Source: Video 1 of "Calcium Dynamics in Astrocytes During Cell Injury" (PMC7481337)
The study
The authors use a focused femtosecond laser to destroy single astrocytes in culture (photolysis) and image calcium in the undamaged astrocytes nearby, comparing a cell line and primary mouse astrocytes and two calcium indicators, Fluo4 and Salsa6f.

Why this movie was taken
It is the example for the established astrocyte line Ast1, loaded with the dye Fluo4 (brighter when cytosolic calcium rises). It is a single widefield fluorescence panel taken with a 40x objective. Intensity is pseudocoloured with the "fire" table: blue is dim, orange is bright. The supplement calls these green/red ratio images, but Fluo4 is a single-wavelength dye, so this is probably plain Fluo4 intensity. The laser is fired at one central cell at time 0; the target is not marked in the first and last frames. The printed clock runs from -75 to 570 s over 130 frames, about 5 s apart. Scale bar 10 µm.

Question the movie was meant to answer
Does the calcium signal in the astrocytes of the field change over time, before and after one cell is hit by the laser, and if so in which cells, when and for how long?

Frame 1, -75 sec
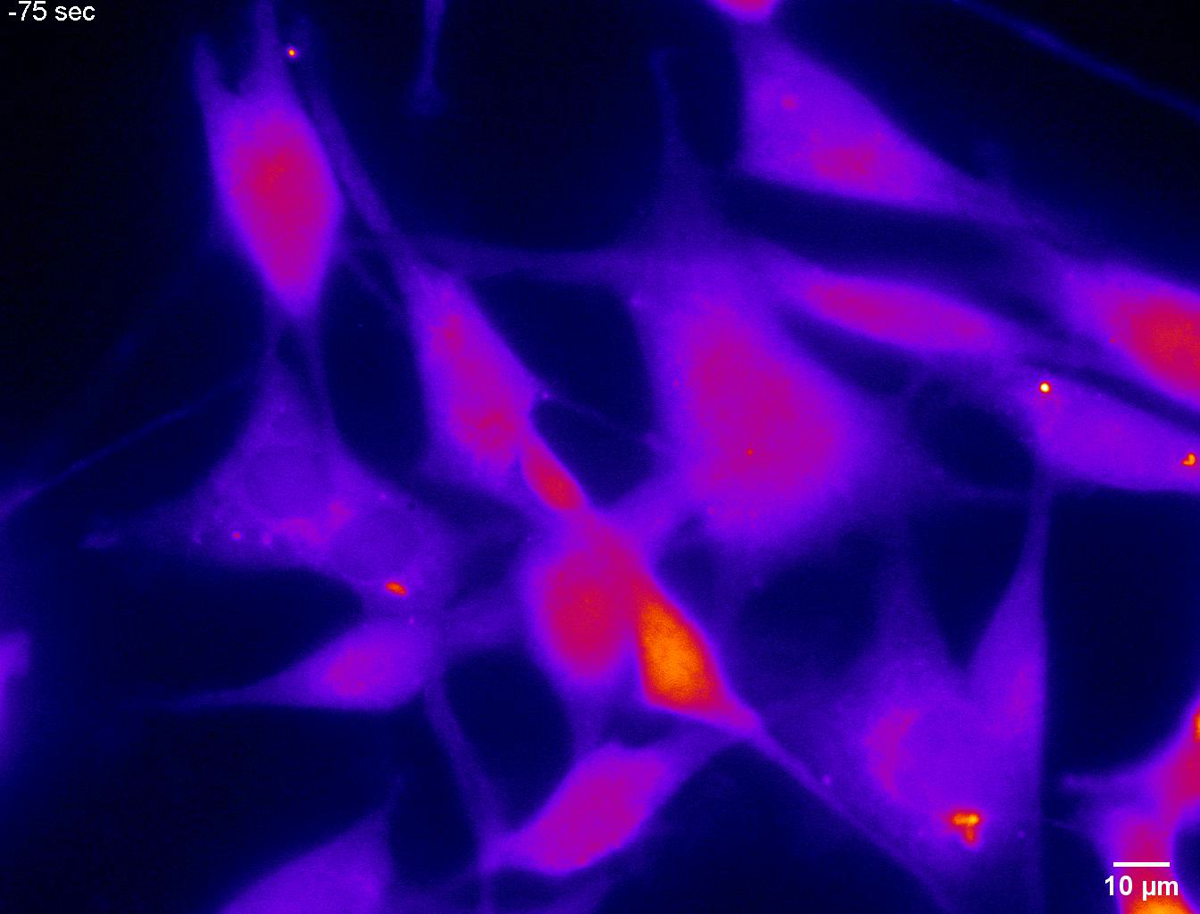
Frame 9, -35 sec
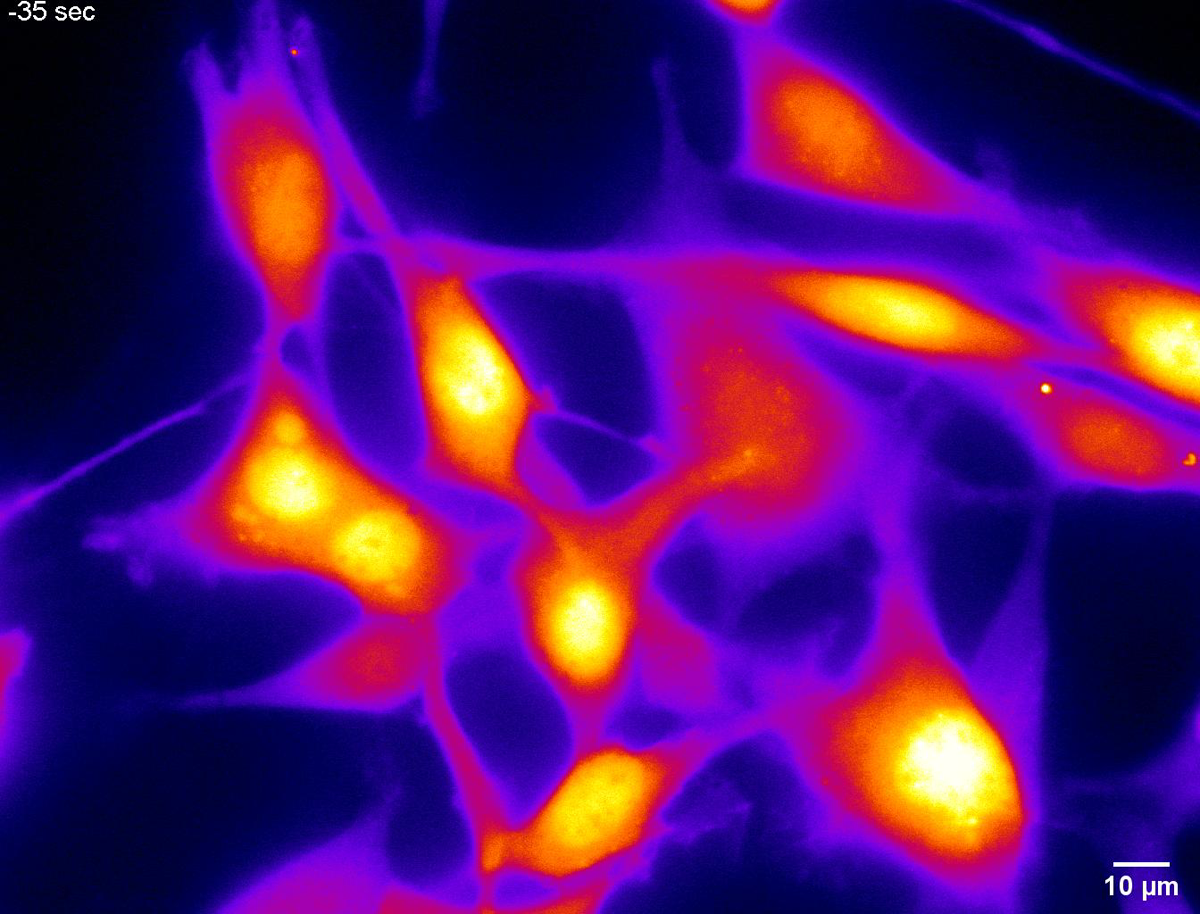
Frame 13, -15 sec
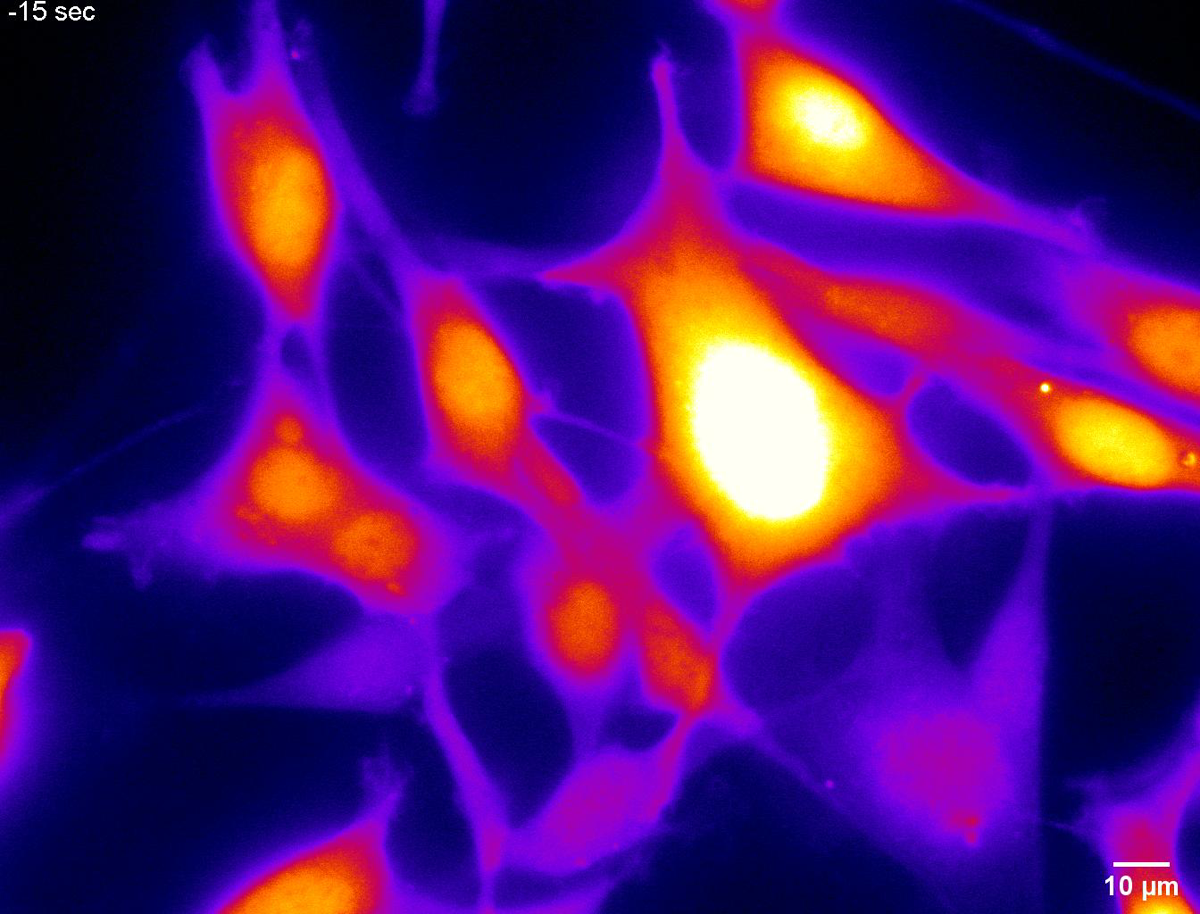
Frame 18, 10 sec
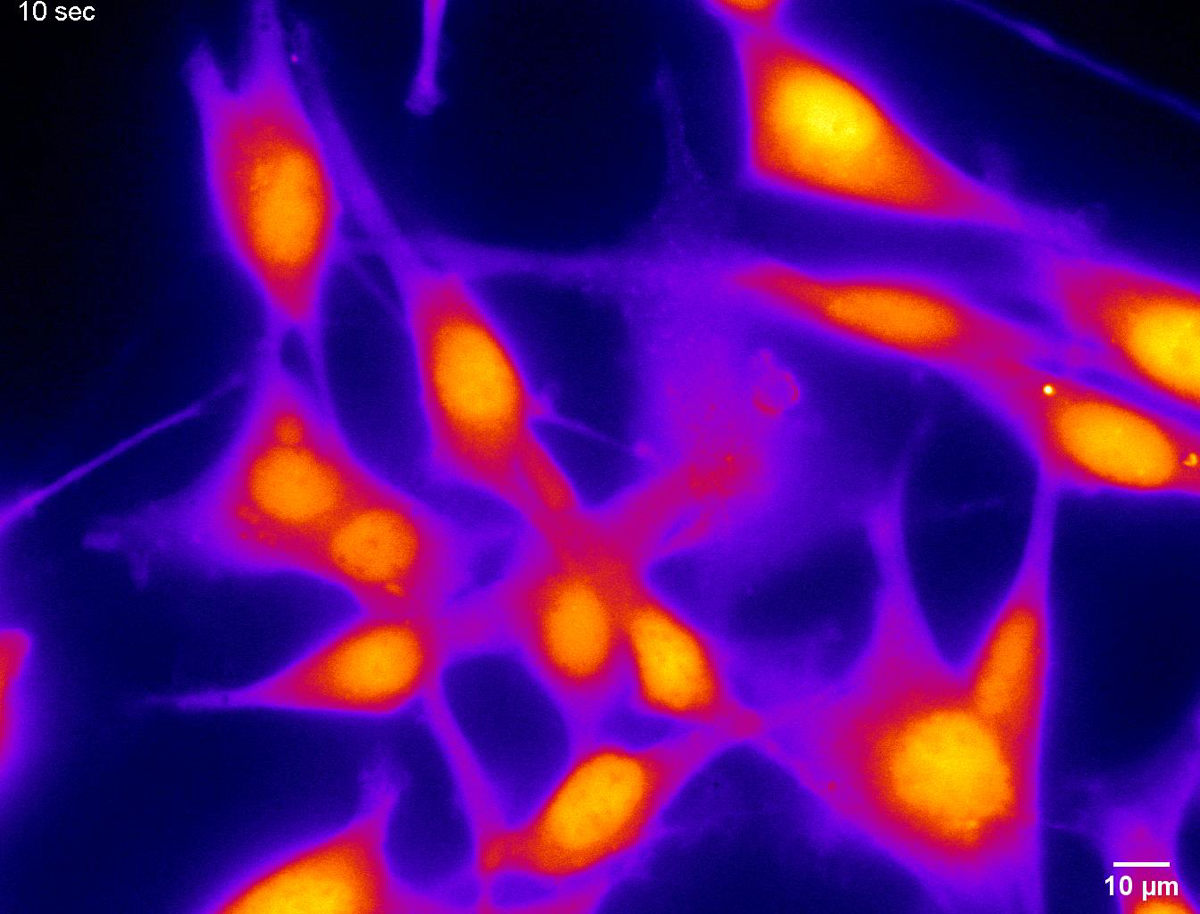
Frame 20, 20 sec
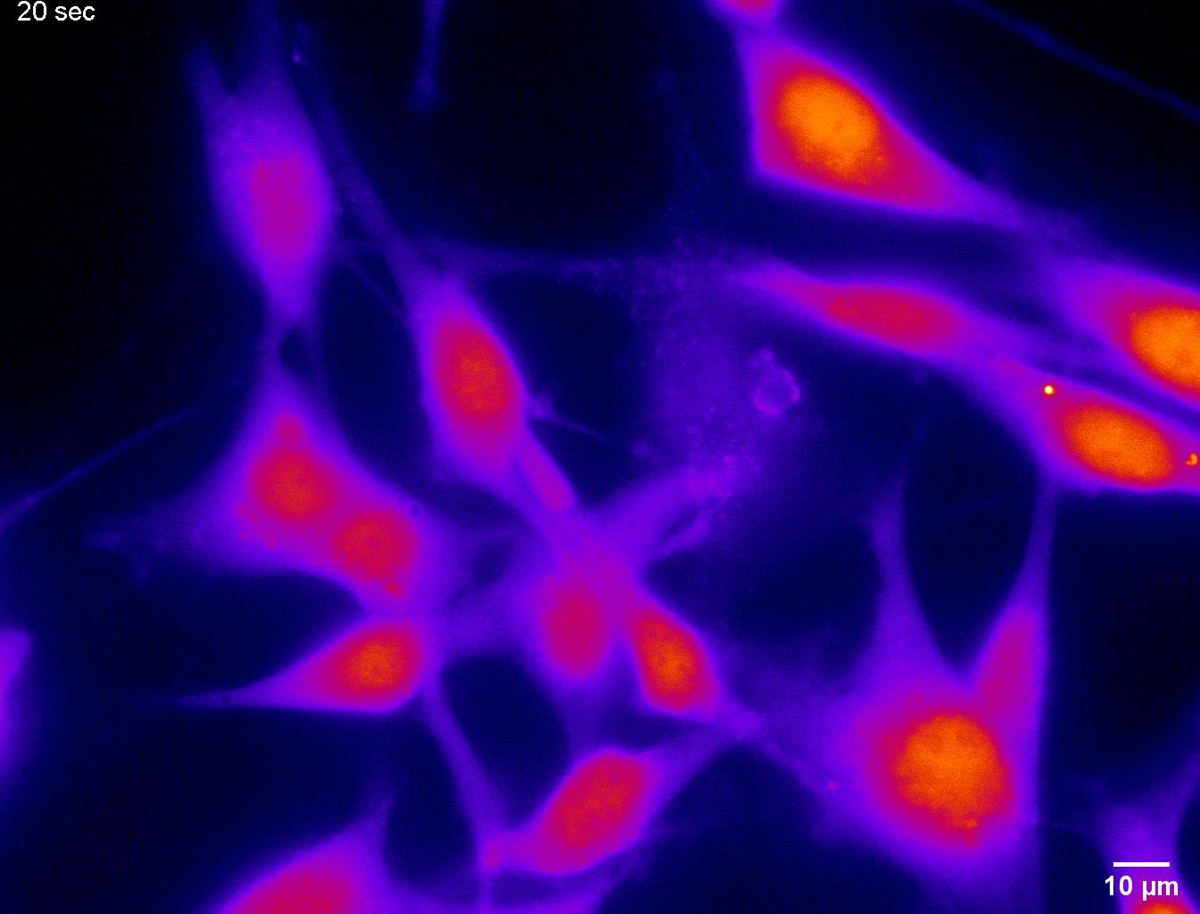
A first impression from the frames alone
The network may have been starting a second round of firing when the laser hit, so part of the injury response could be scheduled. Frames at -60 s and -5 s show the same two separated cells bright (compact and narrow), about 55 s apart, while the lower and large lower-right cells are dim both times. In the first round the left spindle and lower cells fired 10 to 20 s after the compact cell. A repeat would put them near 0 to +15 s, just where the injury response is scored. The large lower-right cell (first peak -35 s) and upper-left cell (about -25 s) rise roughly 20 to 30 s earlier than a repeat predicts, so they are the better evidence for an injury effect. Inference: the shot may have advanced the phase of an oscillating network instead of starting calcium release in resting cells. Only about one round was recorded, so a fixed order is unproven.

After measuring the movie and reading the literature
Second calcium round began before the laser shot
In one astrocyte culture the three cells that fired first in a spontaneous round of calcium signals (3 of 17) were already firing again about a minute later when the laser killed a neighbour, but 11 of the 17 cells then rose well before or somewhat before their expected turn, so a schedule can account for at most a minority of the injury response.

Some tests that the strong claim needs could not be run: there is no long unshot recording, no sham movie and no set of shots at different phases. What follows rests on one field and little more than one round of firing.

The dish was not at rest when the laser fired. In the 75 s before the shot each of 17 measured cells produced one large calcium spike, spread over 44 s. The compact cell, a lower-right edge cell and the narrow cell came first. Before the shot those three, and none of the other 14, spiked again after about 57 to 62 s (a check gave shorter lags because two of them were already rising in frame 1). The observation is confirmed, with three cells rather than two.

How much of the injury response was due anyway? Shifting each first spike by the lag makes the lower cell, left spindle and right-edge cell due within seconds of the shot. With the three already firing, that makes 6 of 17 cells in which schedule and injury cannot be separated. The other 11 were early: the left pair and upper-right spindle by about 2 to 18 s, the rest by about 9 to 33 s. All 11 turned from falling to rising at the shot; the large lower-right cell went from 51 to 237 display units. Sixteen of 17 had their post-shot maximum in that frame. A 44 s sequence does not collapse like that on schedule.

Two controls agree. In Video 2, 11 of 11 primary cells rose at the shot though 10 were flat beforehand. In Figure 2C, five Ast1 cells given a shot into empty space show dispersed repeats from about -10 to +36 s and no common jump (by eye). The control average is near zero.

That the shot advanced an oscillator's phase rather than triggering release is not supported: no full third round followed from which a shift could be measured.

Several results limit this reading. The repeat may reflect independent cells of similar period; the sham cells keep order only roughly and one repeats after 40 s. The later Ast1 paper reports a faster mean rate, 0.033 Hz. Jump size fell with residual brightness (rho -0.96), mostly a ceiling effect, and two cells started bright. Figure 1 labels imply a gap near 12 s across the shot, which would leave 8 of 17 cells clearly early. ATP as trigger comes from that later paper and is untested here.

The practical lesson: in cultures that oscillate, a before/after ratio should be read against each cell's phase.

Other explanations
(a) Whole response is the scheduled round: <3%. Predicted spread about 44 s against one or two frames (17 of 17); Video 2 responds without a round.
(b) No network sequence, only independent cells of similar period: about 50%. One round plus three repeats cannot separate it from a sequence. In the sham traces (n 5, by eye) order is only roughly kept: one cell first peaking at -50 s repeats earliest, at -10 s, after 40 s. So 'the network was starting a round' is inference.
(c) Gap between frames 15 and 16 longer than 5 s, so more cells were due: about 35%. Figure 1 labels them -0.1 and 0.1 min, about 12 s; Methods give about 5 s from shutter closure to first image, in the Salsa6f paragraph. Then left pair and RU become ambiguous too (9 of 17), leaving 8 of 17 early, some by only a few seconds.
(d) First round evoked by light or handling: about 25%, untested. First peaks of sham traces cluster -54 to -26 s and later peaks shrink.
(e) Display, focus, drift or bleed-through artefact: <3%; drift <=0.15 px, neighbours of re-firing cells stay dim.

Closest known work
Nearest, opened: PMC9364045, same group and Ast1 line, 2022. Same: spontaneous oscillations before lysis, interrupted and damped by killing one cell; cells split by prior activity, previously active ones responding with amplitudes like spontaneous spikes; ATP/IP3/ER dependent; time to peak grows with distance. Differs: no analysis of phase, order or which cells were due at the shot. Its mean rate, 0.033 Hz (about 30 s interval), is faster than the about 60 s here and speaks against a general Ast1 period. PMC7481337 (source, opened): sham controls, no phase analysis. Left as new: the count of which cells were due in this one movie (3 firing, 3 due, 11 early of 17). Title/abstract only: PMC5640625 (astrocyte waves by gap junction and ATP), PMC11965341 (p53 phase resetting, a loose parallel). No search hit tested injury timing against astrocyte oscillation phase.

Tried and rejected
Response size against time since first spike: no relation (rho 0.19, p 0.54, n 13). Third, shifted round after the shot: absent, only low scattered bumps. Frame shift as a sign of a long laser gap: <=0.15 px, uninformative. A check lags for compact and botR: replaced because their baselines began mid-rise. Light-evoked transients in print: nothing relevant. Keyword re-read of PMC9364045 gave no match, so I used the body text.

